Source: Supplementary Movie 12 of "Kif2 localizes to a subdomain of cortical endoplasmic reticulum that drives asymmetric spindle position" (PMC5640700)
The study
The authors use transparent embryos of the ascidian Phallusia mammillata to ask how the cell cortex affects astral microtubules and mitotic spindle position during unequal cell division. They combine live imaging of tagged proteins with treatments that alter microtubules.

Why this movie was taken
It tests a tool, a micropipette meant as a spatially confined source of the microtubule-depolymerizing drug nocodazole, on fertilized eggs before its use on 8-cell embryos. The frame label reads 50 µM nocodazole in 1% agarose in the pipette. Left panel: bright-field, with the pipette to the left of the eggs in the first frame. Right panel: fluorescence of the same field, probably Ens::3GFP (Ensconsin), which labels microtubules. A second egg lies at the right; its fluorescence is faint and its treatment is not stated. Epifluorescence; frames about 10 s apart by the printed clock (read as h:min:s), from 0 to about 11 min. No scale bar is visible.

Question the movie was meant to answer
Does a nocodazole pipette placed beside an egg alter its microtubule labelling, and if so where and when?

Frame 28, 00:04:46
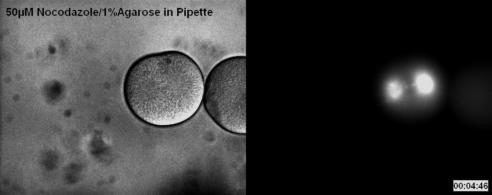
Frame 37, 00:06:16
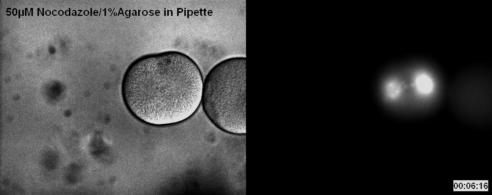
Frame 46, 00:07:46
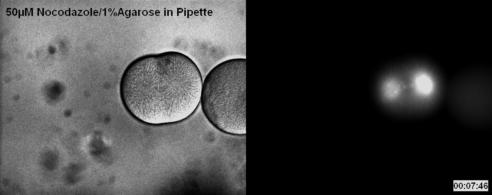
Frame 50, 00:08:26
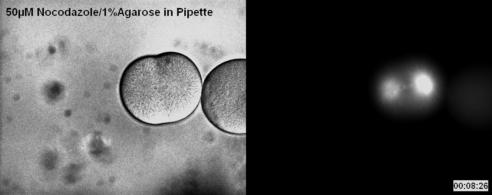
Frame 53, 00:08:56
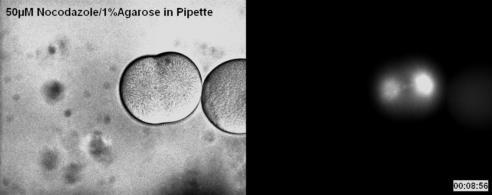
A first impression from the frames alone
One-sided fading lasts too long to be explained easily by freely diffusing drug. Seen: the near core becomes clearly one-sided in its loss only after the pipette has gone. It keeps fading for more than six minutes, while the far focus stays compact until roughly the last 90 s. Established, order of magnitude: a small soluble molecule should spread over the roughly 50 µm between foci in seconds to about a minute, even if cytoplasm slows it tenfold, and the source is gone. Inference: a gradient of free nocodazole inside the egg should flatten before this asymmetry develops. Either drug is trapped locally (yolk, lipid, membrane, tubulin-bound), or a short dose on the near side triggered a lasting change, or the asymmetry is not caused by drug. This bears directly on whether the pipette is a confined source.

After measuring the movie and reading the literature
Near aster dims before drug pipette leaves
In one dividing sea-squirt egg touched on one side by a drug pipette, the nearer microtubule aster began to lose its bright core about a minute before the pipette was removed and kept dimming for six minutes, but without an undrugged egg to compare, the movie cannot show how much of this the drug caused.

The question is whether the aster next to a nocodazole pipette fades after the source has gone in a way that freely spreading drug cannot explain. The evidence is one egg (1 of 1). The decisive tests, a drug-free-pipette zygote, an unsaturated far aster and a drug measurement, cannot be run here.

The continued fading is real. With the pipette absent from frame 28, the near core drops from 208 to 145 gray levels over six minutes in unclipped pixels. Grain stays resolved in the core, and total signal is stable, so the label disperses rather than bleaches.

Two parts of the observation fail because the display clips near 220-228. First, the near-side fall begins about a minute before withdrawal: near area above 200 drops from 134 to 72 pixels between frames 22 and 28, against 280 to 251 on the far side, starting before the bright-field step at frame 26. Second, the far core is not stable: its area above 215 falls from 234 to 138 from frame 22 on.

Other results favour the first reader. Only 20-45% of the near/far ratio change is done by frame 28, depending on clipping depth, so most of it does develop afterwards. Whether the loss slows after withdrawal depends on the measure: core intensity slows, contour areas do not.

Unbound drug should level out in about 2-16 s. With a tubulin Kd of about 1 uM (PMC9194530) and an assumed 20 uM tubulin, it would take about 32-99 s, or 11-125 s over all cases tried. The fitted ratio tail of 200-280 s is longer. But aster loss is not drug concentration: asters turn over slowly and open in telophase anyway. In undrugged Movie 2, 4 of 4 sister pairs change ratio by 9-25% in 5 min, the same size as the zygote's 20% post-withdrawal change. That goes against reading the tail as drug-specific, although stage and microscope differ.

The paper reports the near-side loss and its Fig. 6b shows the egg after withdrawal, without kinetics. Supplementary Fig. 8 concerns pole movement with CellMask. Movies 13 and 14 cannot repeat the test.

I conclude that one-sided drug action beginning in contact, on top of normal telophase, is most likely (about 60%). What is seen is the timing in this egg; cause, trapping and confinement are untested. The movie does not show that the far side was spared.

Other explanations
1) Natural sister asymmetry or telophase remodelling without drug, about 22%. For: foci unequal at frame 1 (0.81); 4 of 4 undrugged pairs change by 9-25%. Against: near side drops faster than far during late contact (>=200 area -46% v -10%); Movie 2 is a different stage and confocal. DMSO pipettes reportedly had no effect on spindle position, but aster intensity was not given.
2) Tilt or focus, about 12%. For: epifluorescence; jumps at frames 4 and 17; bright-field normalised texture changes at frames 26-28 with its mean brightness. Against: fall begins at frames 23-25, before that step; fine grain in the near core stays resolved.
3) Drug trapped in yolk, lipid or membrane, or a latched effect, about 6%. For: tail longer than the buffered estimate. Against: not separable from slow aster kinetics or normal telophase.
4) Bleaching as sole cause: excluded by stable total signal. Display clipping explains the apparent late onset and apparent far stability, but not the near fall itself.

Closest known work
PMC5640700 (opened; source, nearest): same egg, same near-side loss. Left as new: only the timing (onset in contact, 55-80% of the ratio change later, far core also dispersing), in one egg. PMC9194530 (opened): nocodazole-tubulin Kd about 1 uM (cites 2.5 uM); explains possible buffering; no egg or local application. PMC11304547 (not opened; abstract): photoswitchable tubulin inhibitors, reversible with single-cell precision; switched off by light, not diffusion. Searches for local nocodazole or colcemid on eggs and washout retention gave no direct match.

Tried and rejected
My earlier statement that undrugged A4.1 sister ratios do not drift was wrong: they rise 9-19% in 5 min and CAB pairs fall 11-25%. My earlier claim that loss slows after withdrawal is not robust: contour areas do not slow steadily, and the contact share falls from 45% to 20% with deeper common clipping. Near annuli (centroid jumps) and raw far core (pinned at clip) not used. Movie 13: no microtubule readout. Movie 14: interphase. Movie 2 beyond frame 68: pole tracks jump.

